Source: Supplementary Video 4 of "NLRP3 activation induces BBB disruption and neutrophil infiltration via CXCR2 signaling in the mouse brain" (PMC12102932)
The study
The authors ask how the inflammasome sensor NLRP3 in neutrophils, and signalling through the chemokine receptor CXCR2, relate to neutrophil entry and the blood-brain barrier in mice.

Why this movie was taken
It is the vehicle (diluted DMSO) condition for a CXCR2 antagonist experiment, in mice expressing a constitutively active NLRP3 (D301N) in neutrophils only. Cortical blood vessels of a live anaesthetised mouse were filmed by two-photon microscopy through a cranial window after intravenous 10 kDa Texas Red-dextran, a fluorescent tracer of the blood plasma. Both panels show the same field: left, the original red signal; right, the same signal on a rainbow intensity scale (blue low, red high). Neutrophils are not shown. One frame per minute; printed clock 00:00:00 to 00:29:00 (h:min:s). Scale bar 50 µm.

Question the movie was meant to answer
How is the dextran signal distributed inside and outside the vessels, and does this change over about 30 min?

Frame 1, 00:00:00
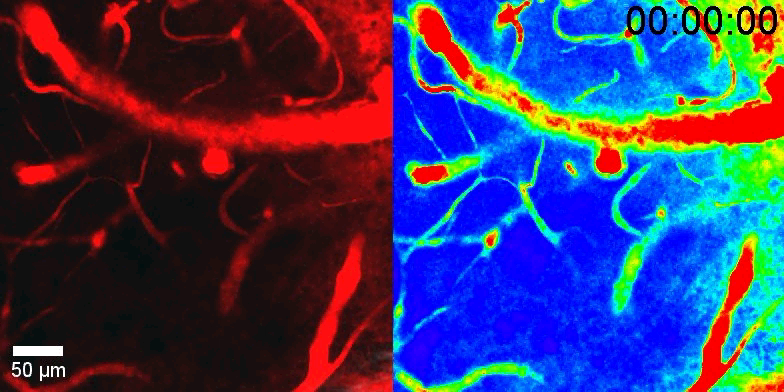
The brain's microvessels are carrying dextran-labelled plasma, and at this first time point most of the tracer is still inside them. It fills a large vessel, probably at or near the cortical surface, along with its neighbours and fine capillaries. The round profile beside the large vessel is probably a branch running steeply through the imaging plane.

In healthy cortex, endothelial cells joined by tight junctions, with little vesicular transport and with support from pericytes and astrocyte endfeet, keep a 10 kDa dextran largely in the blood. Here the neutrophils carry an overactive NLRP3. In other work, active NLRP3 drives caspase-1 and IL-1β release, which can inflame endothelium, while CXCR2 guides neutrophils toward chemokines. Vehicle leaves CXCR2 unblocked, so the film tests whether this barrier holds; neutrophils are not visible, so their part can't be read directly.

The tissue is already uneven: between vessels on the left and lower centre it is nearly free of tracer, whereas a diffuse haze surrounds the vessels toward the right edge. That could be early leakage, but out-of-focus fluorescence from bright or overlying meningeal vessels would look similar. Spreading haze while the vessels stay steady or dim would favour leakage.

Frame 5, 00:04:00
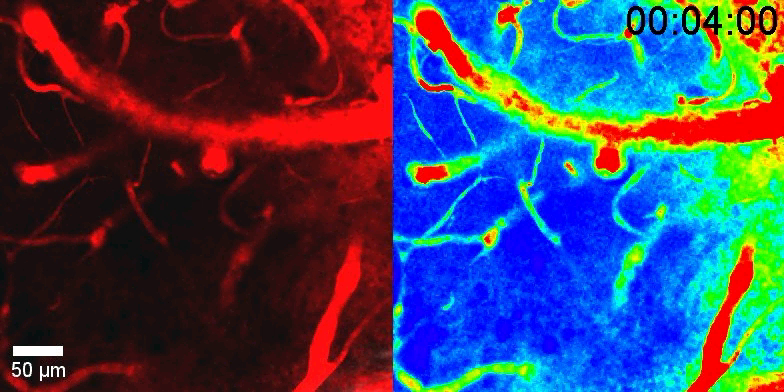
Dextran is probably beginning to escape into the brain tissue near the right edge. Over four minutes the haze there strengthens below the large vessel and around the steep vessel at lower right, and it extends weakly toward the centre. A second, weaker haze appears beside the vessel at the lower edge of the field. Tissue around the left-hand vessels stays almost free of tracer, so the barrier seems to be failing locally.

Small, round dark gaps now stand out in the haze. They are probably cell bodies excluding a tracer that fills the narrow extracellular space around them, as in shadow imaging of living cortex [PMC10570379], which favours leakage over simple out-of-focus glow. With the diffusion coefficient used for 10 kDa dextran in brain [PMC5578736], tracer could spread about 100 µm or more in four minutes, so this pace is plausible.

Several capillaries fade or show different segments, indicating a slight focal shift that could add to the change. Much of the large vessel is saturated, but its unsaturated middle stretch does not brighten overall, so a surge of tracer in the plasma is an unlikely cause. The leaking vessel isn't identifiable, nor is any neutrophil cause.

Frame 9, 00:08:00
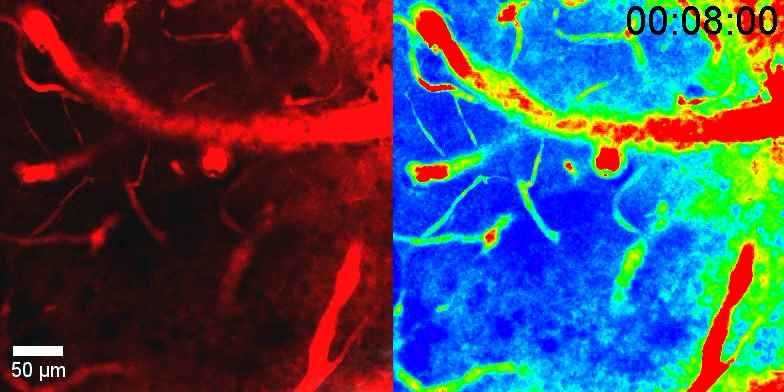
Dextran continues to build up in the extracellular space of the cortex, consistent with ongoing leakage that outpaces clearance. The haze thickens gradually along the right side, around the steep vessel and below the large one. It also rises in the lower-centre tissue and along the vessel at the lower edge, and begins to reach the lower-left tissue, which was almost free of tracer at four minutes. Small vessels do not brighten together: the wide curved vessel gains signal, while the thin loop and the small profile beside it dim. A general rise in signal is therefore unlikely to explain the haze.

Round dark gaps are now clearer in the lower centre, because the tissue around them brightens more than they do, as expected if tracer is filling the space around cell bodies that exclude it. This strengthens the leakage reading.

The spread is uneven: the tissue just below the central capillaries stays dark while tissue farther down brightens. Tracer is therefore probably arriving from near the lower edge or from another depth as well as from the right. The thin loop's fading probably reflects a focal shift, not vessel loss.

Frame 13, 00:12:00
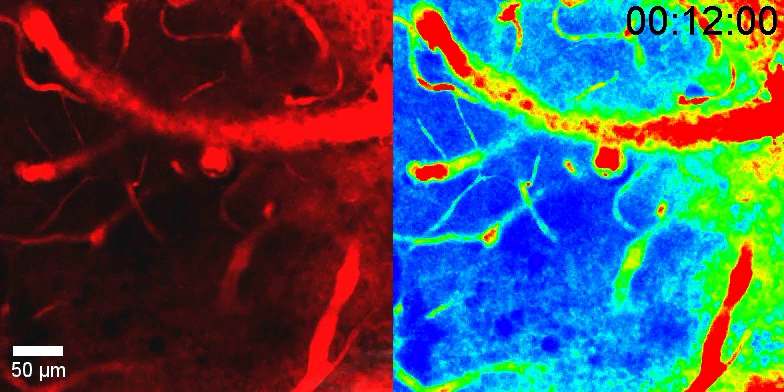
Dextran keeps accumulating in the cortical tissue, and the gain is modest but widespread. The haze deepens between the large vessel and the steep vessel at lower right, and its brighter zone edges slightly toward the centre. The lower-left tissue and the tissue near the left part of the large vessel gain almost as much signal, and the lower-centre tissue gains a little less. Leakage therefore probably still outpaces clearance, and the sources need not all lie on the right. The tissue just below the central capillaries remains nearly free of tracer, which argues against a uniform rise in signal.

The round vessel profile beside the large vessel keeps a dark rim, so tracer isn't visibly pooling around it in this plane. That argues against it as the main local source; the rim is probably vessel wall or a perivascular space.

Fine capillary segments appear below the large vessel and near the central capillaries while neighbours fade. This is probably a slow focal shift rather than vessels opening, and it could contribute to small changes in haze.

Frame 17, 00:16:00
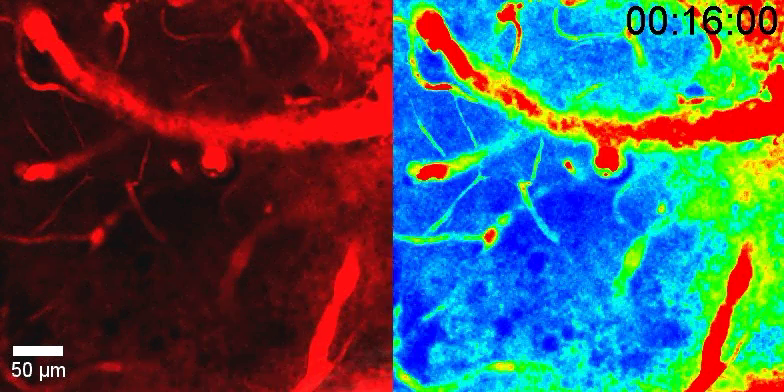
Dextran continues to accumulate in the cortex, but slowly. Just below the large vessel on the right, a patch of haze gradually strengthens and its edge advances about 20 µm toward the centre. The tissue around the left-hand capillaries and the lower-centre tissue also gain a little signal. To the right of the steep vessel, by contrast, the haze has almost stopped rising, so entry and removal may already be close to balanced there. The thin loop and the small vessel profile beside it dim, so tracer in the tissue is rising without a matching rise in those vessels. That still fits leakage, though the capillaries' fading probably includes a focal shift.

The evidence is weaker than earlier, because the left part of the large vessel also brightens by the end, so a change in focus or overall signal could account for some of the small gain. The tissue below the central capillaries nevertheless stays dark, which argues against a uniform rise.

The round dark gaps in the lower centre keep their positions, as expected of resident cell bodies, probably neurons or glia, with tracer in the spaces around them. The steep vessel at lower right stays saturated, so plasma still probably supplies tracer, but the leak site remains unresolved.

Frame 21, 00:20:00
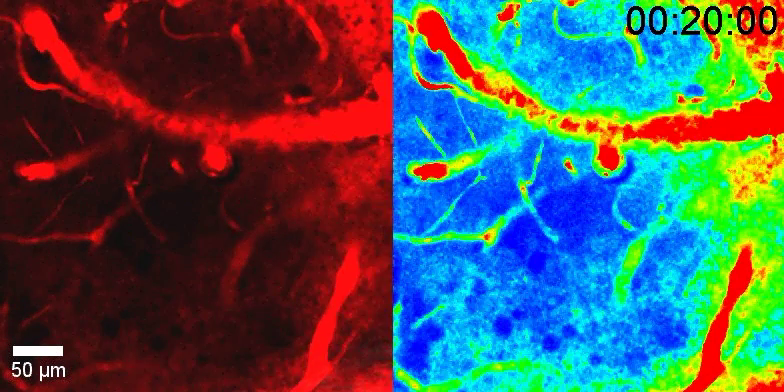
Dextran keeps collecting in the cortex on the right, and the gain is now concentrated in one patch between the large vessel and the top of the steep vessel. That patch intensifies stepwise from minute to minute, so it isn't flicker, while the middle of the large vessel loses some signal. Local tracer is thus rising without a matching rise in the blood signal nearby, which favours leakage.

A thin darker band separates the patch from the large vessel's edge, and small dark gaps, probably cell bodies, interrupt it. Blur spilling from that vessel would probably fade smoothly away from its wall, so tracer may be arriving from a leak just above or below this plane.

Farther away, the lower-centre tissue gains only slightly and the tissue below the central capillaries stays dark. Free diffusion of a 10 kDa dextran should have carried tracer more than 100 µm by now [PMC5578736], so limited spread alone doesn't explain that dark zone; local clearance, or shading by overlying blood vessels, may contribute. A thin looping capillary sharpens as the small profile beside it fades; this is probably slow focal drift, which could still account for part of the patch's gain.

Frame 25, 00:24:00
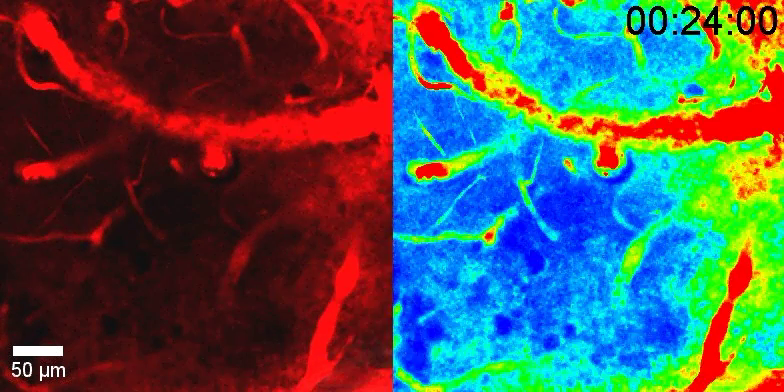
Dextran in the cortex on the right is now spreading slightly more than it is building up. The patch below the large vessel changes little over these four minutes, while moderate haze edges toward the wide curved vessel, the tissue on the central side of the steep vessel brightens slightly, and the lower-centre tissue gains a little. Tracer entry into the patch is probably close to being balanced by diffusion outward and clearance, though the gain is small.

The steep vessel's upper end dims and its middle looks narrower, by about 4 µm, yet the haze around it persists. That weakens the idea that this haze is merely glow from the vessel. Narrowing could mean constriction, but a focal shift is likelier: the wide curved vessel brightens as the thin loop beside it fades, as expected if neighbouring vessels at different depths move in and out of the plane.

Tissue below the central capillaries remains dark, so tracer accumulation is still regional. The leak site remains unresolved.

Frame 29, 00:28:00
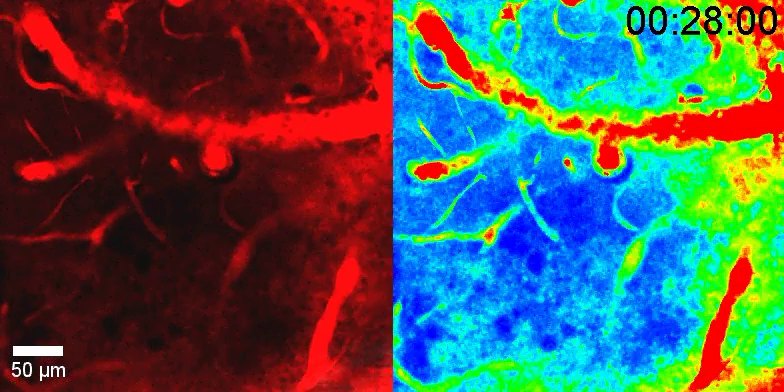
Dextran in the cortex has reached a near plateau: over these four minutes the haze on the right neither builds nor spreads clearly, and the brightest part of the patch below the large vessel ends slightly weaker. The lower-centre and lower-left tissue also hold steady. Entry from blood is probably now roughly matched by diffusion and clearance. A falling plasma level could also weaken the gradient, but the unsaturated stretch of the large vessel shows no clear overall fall, and saturation elsewhere hides the rest, so a plateau doesn't show that the barrier has resealed.

The steep vessel's narrowed middle regains its width within about a minute, and the thin loop and fine capillaries on the left sharpen by the end. A focal shift explains these together better than constriction and relaxation, and may account for the patch's small loss.

The haze persists on the right while tissue below the central capillaries stays dark, so the movie still supports regional leakage. Without visible neutrophils or a control here, it cannot assign the cause to NLRP3 or CXCR2.

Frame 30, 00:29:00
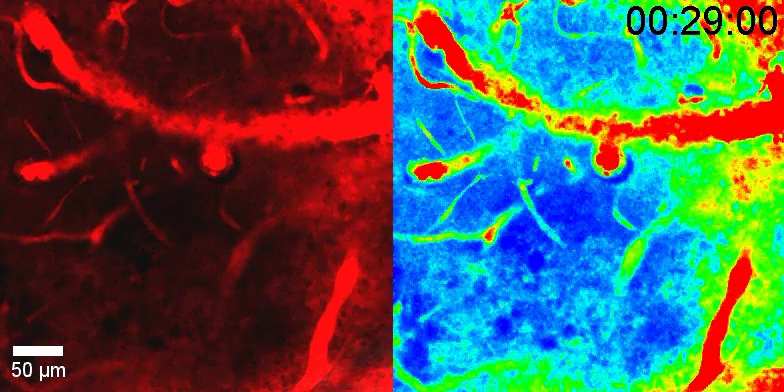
The cortex stays near its dextran plateau in this last minute. The haze between the large vessel and the steep vessel persists with the same dark gaps, and the tissue below the central capillaries remains nearly free of tracer. Haze just below the large vessel looks slightly broader toward the centre, but the upper arc of the thin capillary loop drops out at the same time, so a small focal shift could explain both.

Across the half hour, tracer outside the vessels rose most on the right, but signal in the lower-centre and lower-left tissue also roughly doubled from a much lower start, before levelling off. That pattern best fits leakage through a weakened barrier at more than one place, strongest on the right, with entry later roughly offset by diffusion and clearance. Focal drift and out-of-focus glow probably contribute, and haze was already present on the right at the start, so some leakage may predate the film. The route across the endothelium and the neutrophils' role remain unseen; testing CXCR2 requires the antagonist-treated comparison.

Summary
Brain endothelium normally keeps most 10 kDa dextran in the plasma; where the barrier weakens, tracer enters the narrow space around cells, then diffuses and is cleared. At 00:00 dextran fills the vessels, but haze already lies toward the right edge, so some leakage may predate the film. By 00:08 haze has thickened around the steep vessel and below the large one, and weaker signal has reached the lower-centre tissue, the vessel at the lower edge and then the lower left. Round dark gaps become clearer there, probably cell bodies excluding tracer. Through 00:16 haze rises slowly and widely, and from 00:16 to 00:20 it gathers mainly in a patch between the large and steep vessels. Growth slows at different times: by about 00:12 to the right of the steep vessel, by about 00:16 in the lower centre and by about 00:20 in the patch. From 00:24 to 00:29 the tissue is near a plateau, probably as entry is offset by diffusion and clearance; the large vessel shows no clear fall in plasma tracer, but much of it is saturated. Tissue below the central capillaries stays comparatively dark. Focal drift probably explains the capillaries that fade and return.

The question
Dextran stays brightest inside the vessels, but extravascular signal rises over the half hour: most on the right (about 1.7-fold from an already hazy start), with roughly a doubling from a low level in the lower centre and lower left. Comparing 00:00 with 00:08 and 00:16 shows most of the change; 00:24 and 00:29 show the near plateau. The movie answers the distribution question clearly in qualitative terms, but only partly establishes leakage. Uneven spread, dark cell-sized gaps and no shared brightening of small vessels favour leakage. Focal drift, out-of-focus glow and saturation prevent a measure of leak rate. In the companion movies, the dimmer tissue hardly changes in the PBS control and rises about a third as much as here with the CXCR2 antagonist. That comparison supports leakage here and fits a CXCR2 effect, but it is one field per condition with unknown display settings. It can't show that neutrophils are responsible, and brain endothelial CXCR2 can itself affect the barrier [PMC11274668].

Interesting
1. Leakage is regional: the right fills most, the lower centre and lower left fill weakly, and tissue below the central capillaries stays dark. Free diffusion of 10 kDa dextran over half an hour should largely smooth such differences [PMC5578736], so local clearance, shading by overlying vessels or a tilted imaging plane may sustain them. A faint fibrous texture in the lower-right corner, perhaps meningeal collagen, suggests that part of the right side lies near the brain surface. I am moderately sure of the pattern, unsure of the cause. Repeated z-stacks with labelled neutrophils and artery/vein markers could locate the source.

2. A dark rim around the round vessel profile is visible by 00:04 and widens toward 00:29 as the bright edge of the profile draws back on that side and the surrounding tissue fills. Vessel wall or a perivascular compartment may exclude tracer, and drift may help reveal it. The rim is clear; its identity is uncertain. Labelling smooth muscle and astrocyte endfeet in z-stacks would test this.

3. A dark, roughly cell-sized gap just above the large vessel on the right emerges by 00:04 to 00:08 and persists to 00:29, bordered below by bright signal. Its own signal hardly changes while the tissue around it brightens, so it was probably present from the start and revealed as tracer filled in. It could be a perivascular cell or a tracer-free space, but confidence is low because focus shifts. Macrophage and neutrophil labels would discriminate.

